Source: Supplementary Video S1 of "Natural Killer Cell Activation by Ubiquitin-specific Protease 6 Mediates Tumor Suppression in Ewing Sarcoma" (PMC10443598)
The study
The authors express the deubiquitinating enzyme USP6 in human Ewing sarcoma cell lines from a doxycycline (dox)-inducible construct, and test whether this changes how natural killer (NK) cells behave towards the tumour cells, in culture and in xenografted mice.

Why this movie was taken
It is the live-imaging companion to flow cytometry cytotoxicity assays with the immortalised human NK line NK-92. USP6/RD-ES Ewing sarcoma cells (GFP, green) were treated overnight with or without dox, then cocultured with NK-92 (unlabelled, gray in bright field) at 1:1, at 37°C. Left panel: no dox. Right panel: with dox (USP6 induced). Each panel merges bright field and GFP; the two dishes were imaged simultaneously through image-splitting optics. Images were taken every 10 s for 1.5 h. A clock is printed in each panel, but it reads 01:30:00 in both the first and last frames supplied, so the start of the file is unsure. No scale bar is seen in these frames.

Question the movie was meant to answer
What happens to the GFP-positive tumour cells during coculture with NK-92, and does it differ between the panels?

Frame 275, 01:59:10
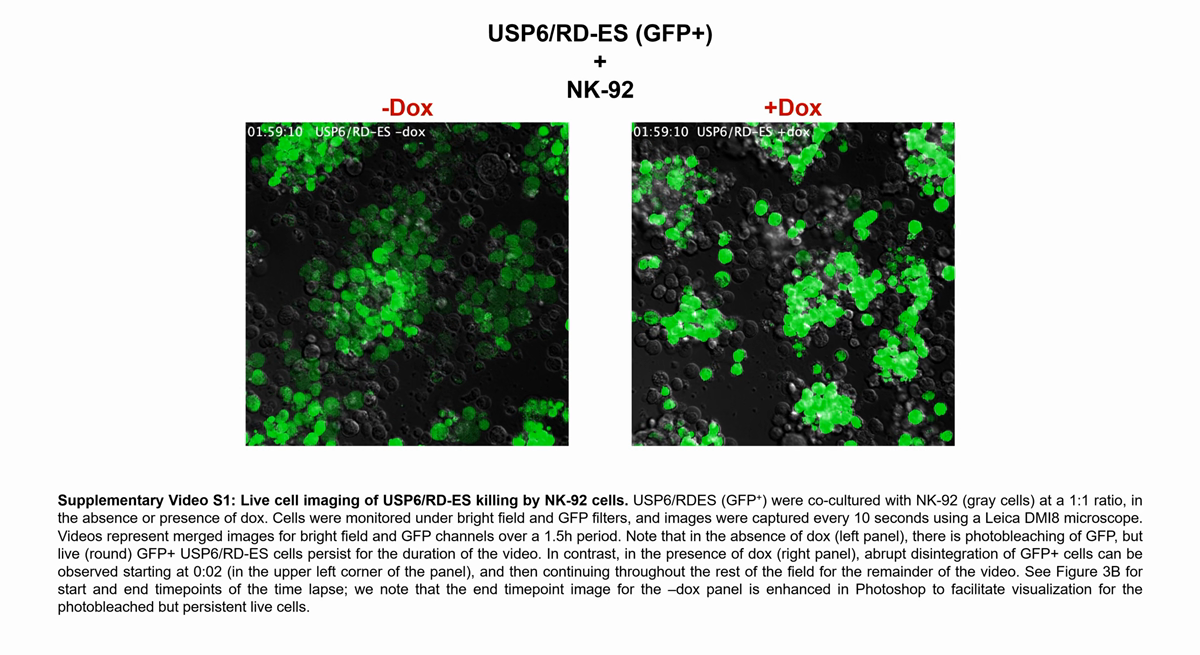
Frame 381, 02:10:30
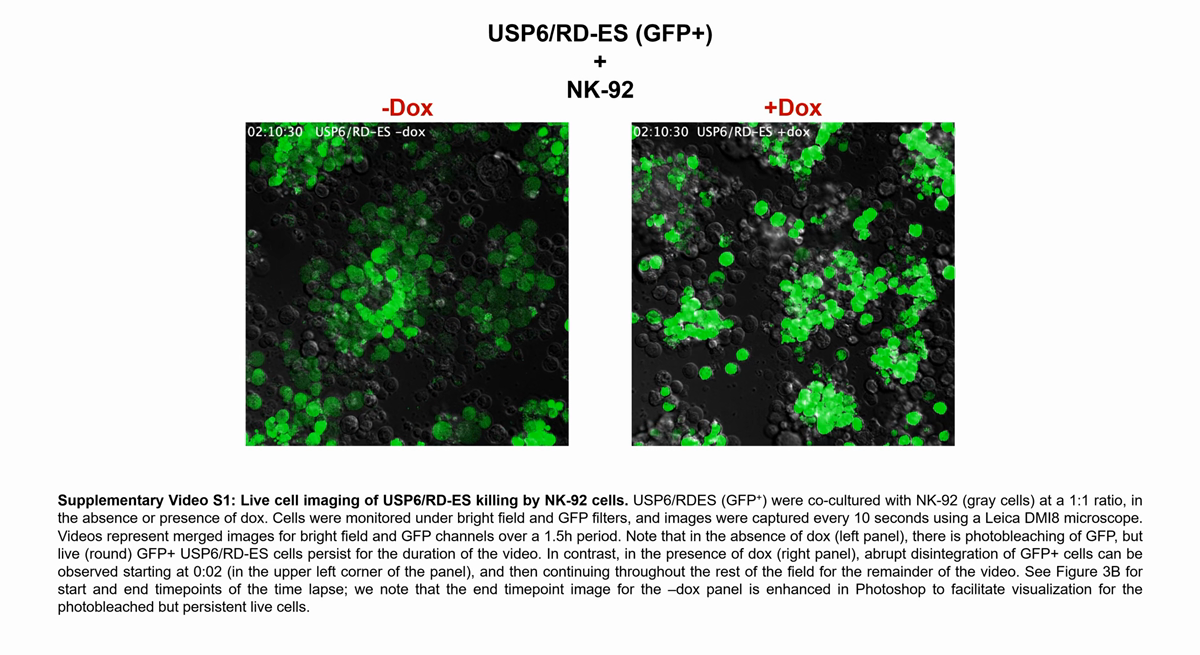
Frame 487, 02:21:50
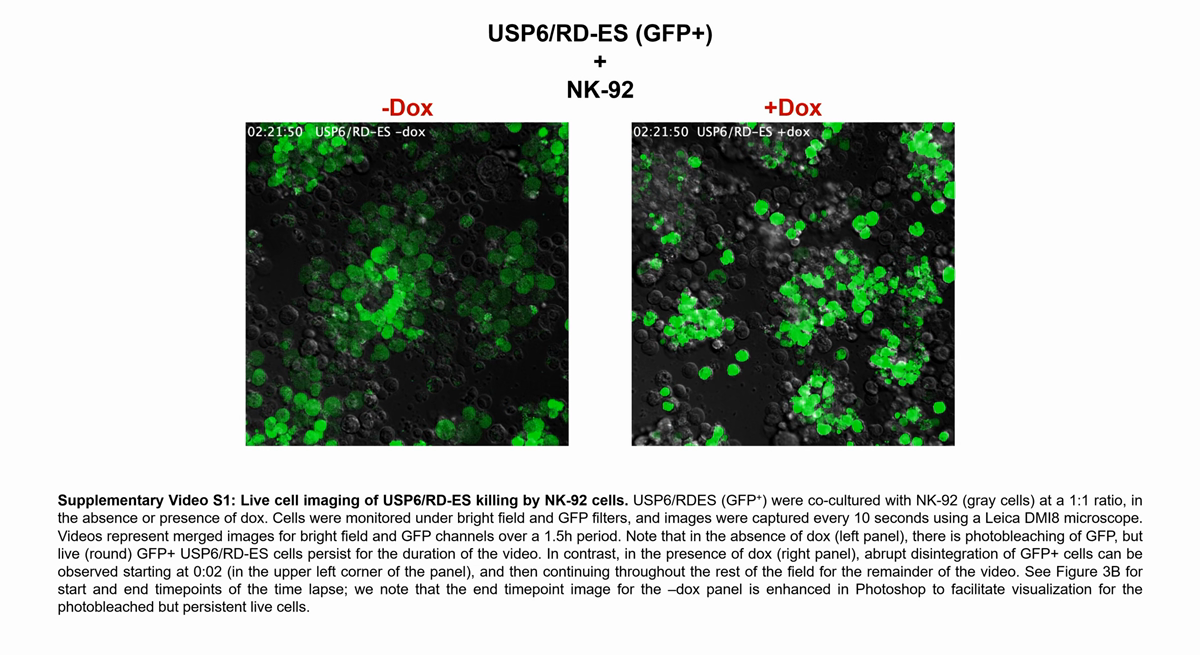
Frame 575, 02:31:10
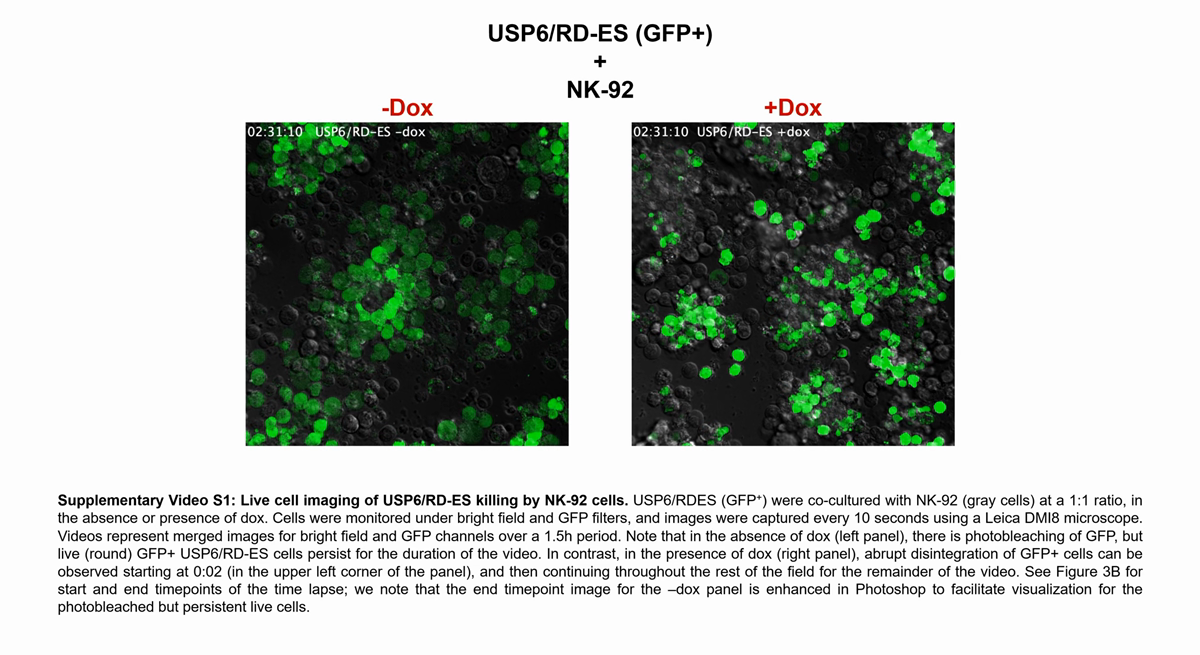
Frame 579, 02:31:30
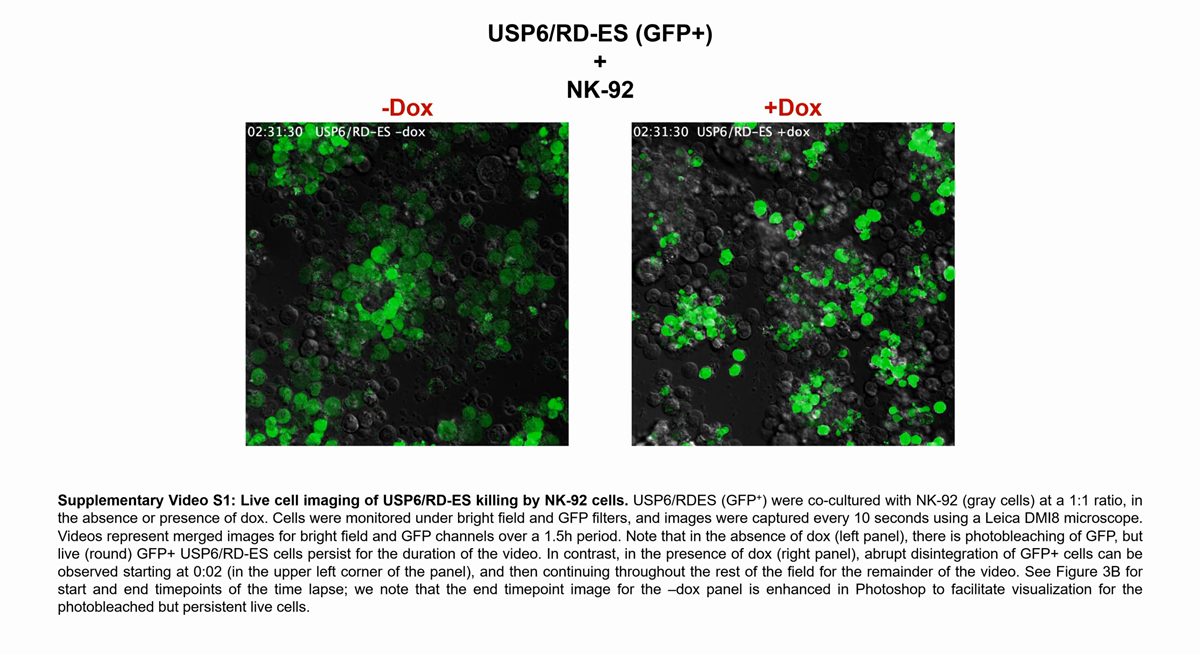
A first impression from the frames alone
Clusters separate into beads minutes before they lose GFP. Frames show the bottom cluster change from a smooth fused mass to a swollen, grape-like group of distinct round bodies at about 02:06-02:16, before gaps and GFP loss spread from about 02:19. The cluster right of centre and the left-hand cluster pass through similar stages at their own times. GFP-positive area hardly falls during beading. Inference: rounding, cortical contraction or loss of cell-cell adhesion comes before membrane leakage, so commitment to death may come earlier than GFP loss suggests. Loosening might also expose more surface to NK-92 and speed the collapse.

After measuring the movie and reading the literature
Dying tumour clumps turn bumpy while losing signal
Two of four measured tumour clumps in the killing dish turn bumpy some minutes before most of their green signal is lost, but in single cells that could be followed the signal usually fell first, so this looks like ordinary one-by-one cell death and not an early warning step.

When natural killer cells kill a tumour cell, the target often bulges or breaks up and its membrane fails. The first reader saw clumps of green Ewing sarcoma cells become grape-like minutes before losing their green signal, and inferred that rounding or loosening comes before leakage.

The inference fails the most direct test available. Of 26 isolated green bodies that lost half their signal in the USP6-induced dish, the outline changed before a 15% signal fall in only 2; in 24 the signal fell first or the outline change was never scored. The outline measure is coarse, and cells inside clumps could not be followed, so this is evidence against, not disproof.

The clump-level observation is partly right. It holds in 2 of 4 clumps, and only the bottom one keeps the order at every setting. There, creases rise at frames 401-413 and summed signal falls below 90% at 465-485, about five to nine minutes later; green area first grows to 1.24 times baseline. The centre clump changes shape and dims together, and the left one is mixed. None of 3 uninduced clumps beads, though one of them grows, so swelling is not specific. Drift and focus do not explain the change.

The apparent lag is inflated. In frame 1, 57% of green pixels are overexposed, so early leakage cannot be seen; pixels begin leaving that state at or before crease onset in most settings. In small tiles contrast rises together with the first visible signal fall. The bottom clump also already contains a fragmenting cell by frames 209-243 and a fading one by 363-387.

The simplest account is cells dying one after another in a packed group: some fragment, some fade while still rather smooth, and the sum looks beaded while much signal remains. Mechanism is untested: there is no leak dye, caspase reporter, adhesion marker or induced dish without NK cells.

The known literature covers the general idea. Blebbing then lysis, with dye entry 1-1.5 minutes after actin loss, is reported for NK killing (PMC8323222), and protease activity 10-20 minutes before visible death for an NK-92 line (PMC6092488). The source paper reports abrupt destruction and shows only first and last frames; Fig S3 is flow cytometry.

What remains is one half-clump that roughens near frame 447 and dims near 575, and that depends on threshold. Neighbours pulling away as they die explains it as well.

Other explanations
A. Clipping hides boundaries and early leakage. For: clipped pixels fall at or before crease rise in most settings; GFP first in 24 of 26 single bodies. Against as sole cause: knobs, gaps and area gain are shape changes; dimming simulation does not create creases. Sole cause 10%; contributor to the apparent lag, likely.
B. Clump-wide loosening before any damage, exposing more surface. For: left half of bottom clump rough at 447, GFP<90% at 575 (1 half-clump, threshold-dependent); gap between halves from about 371-419. Against: other cells of the same clump already fragmenting or fading at 209-387; 2 of 4 clumps do not keep the order; single bodies usually dim first; a gap can be dying neighbours pulling away. 8%.
C. True single-cell rounding/contraction before leakage, missed by my coarse outline measure. For: published order; fragments still holding GFP. Against: 2 of 26 only. About 10%; could hold alongside the main account.
D. Focus or height change. Against: steady sharpness, no drift. 2%.
E. NK-92 cells wedging in. Not testable; unlabelled cells cannot be followed inside the clump.

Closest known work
PMC8323222 (opened), nearest: NK-induced target death scored by blebbing followed by lysis; in MCF7, F-actin largely depolymerised within 2 min and propidium iodide entry followed 1-1.5 min later; reporter lost abruptly upon extensive blebbing. Same kind of sequence, single epithelial cells with markers; differs in primary NK and no packed Ewing clumps. PMC6092488 (opened): NK92-C1 on HeLa, granzyme B reporter cleaved about 20 min and caspase-3 about 10 min before death scored by rounding/shrinkage; already shows commitment before visible death. PMC10563152 (opened): label-free apoptotic bodies under T-cell attack; 70% of events missed by Annexin V. PMC12520373 (opened): NK on spheroids every 6 h, no loosening sequence in passages read. PMC4820656 (opened): NK microchip assay, not on this point. Left as new: only that the beaded stage is visible in USP6/RD-ES clumps, a cell-line instance.

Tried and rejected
Pre-leak rounding as a general single-cell step: not supported, 2 of 26. Tile contrast as a pre-leak marker: rises with the GFP fall itself. Area gain as a +dox sign: 1 of 3 -dox clusters also grows 1.18x. Focus and drift: rejected. Clipping as sole cause: not sufficient. Blue-channel bright field as independent proof: weak, GFP edges bleed into it. Script failures at checks were rerun; first crop of the bottom cluster was too low.

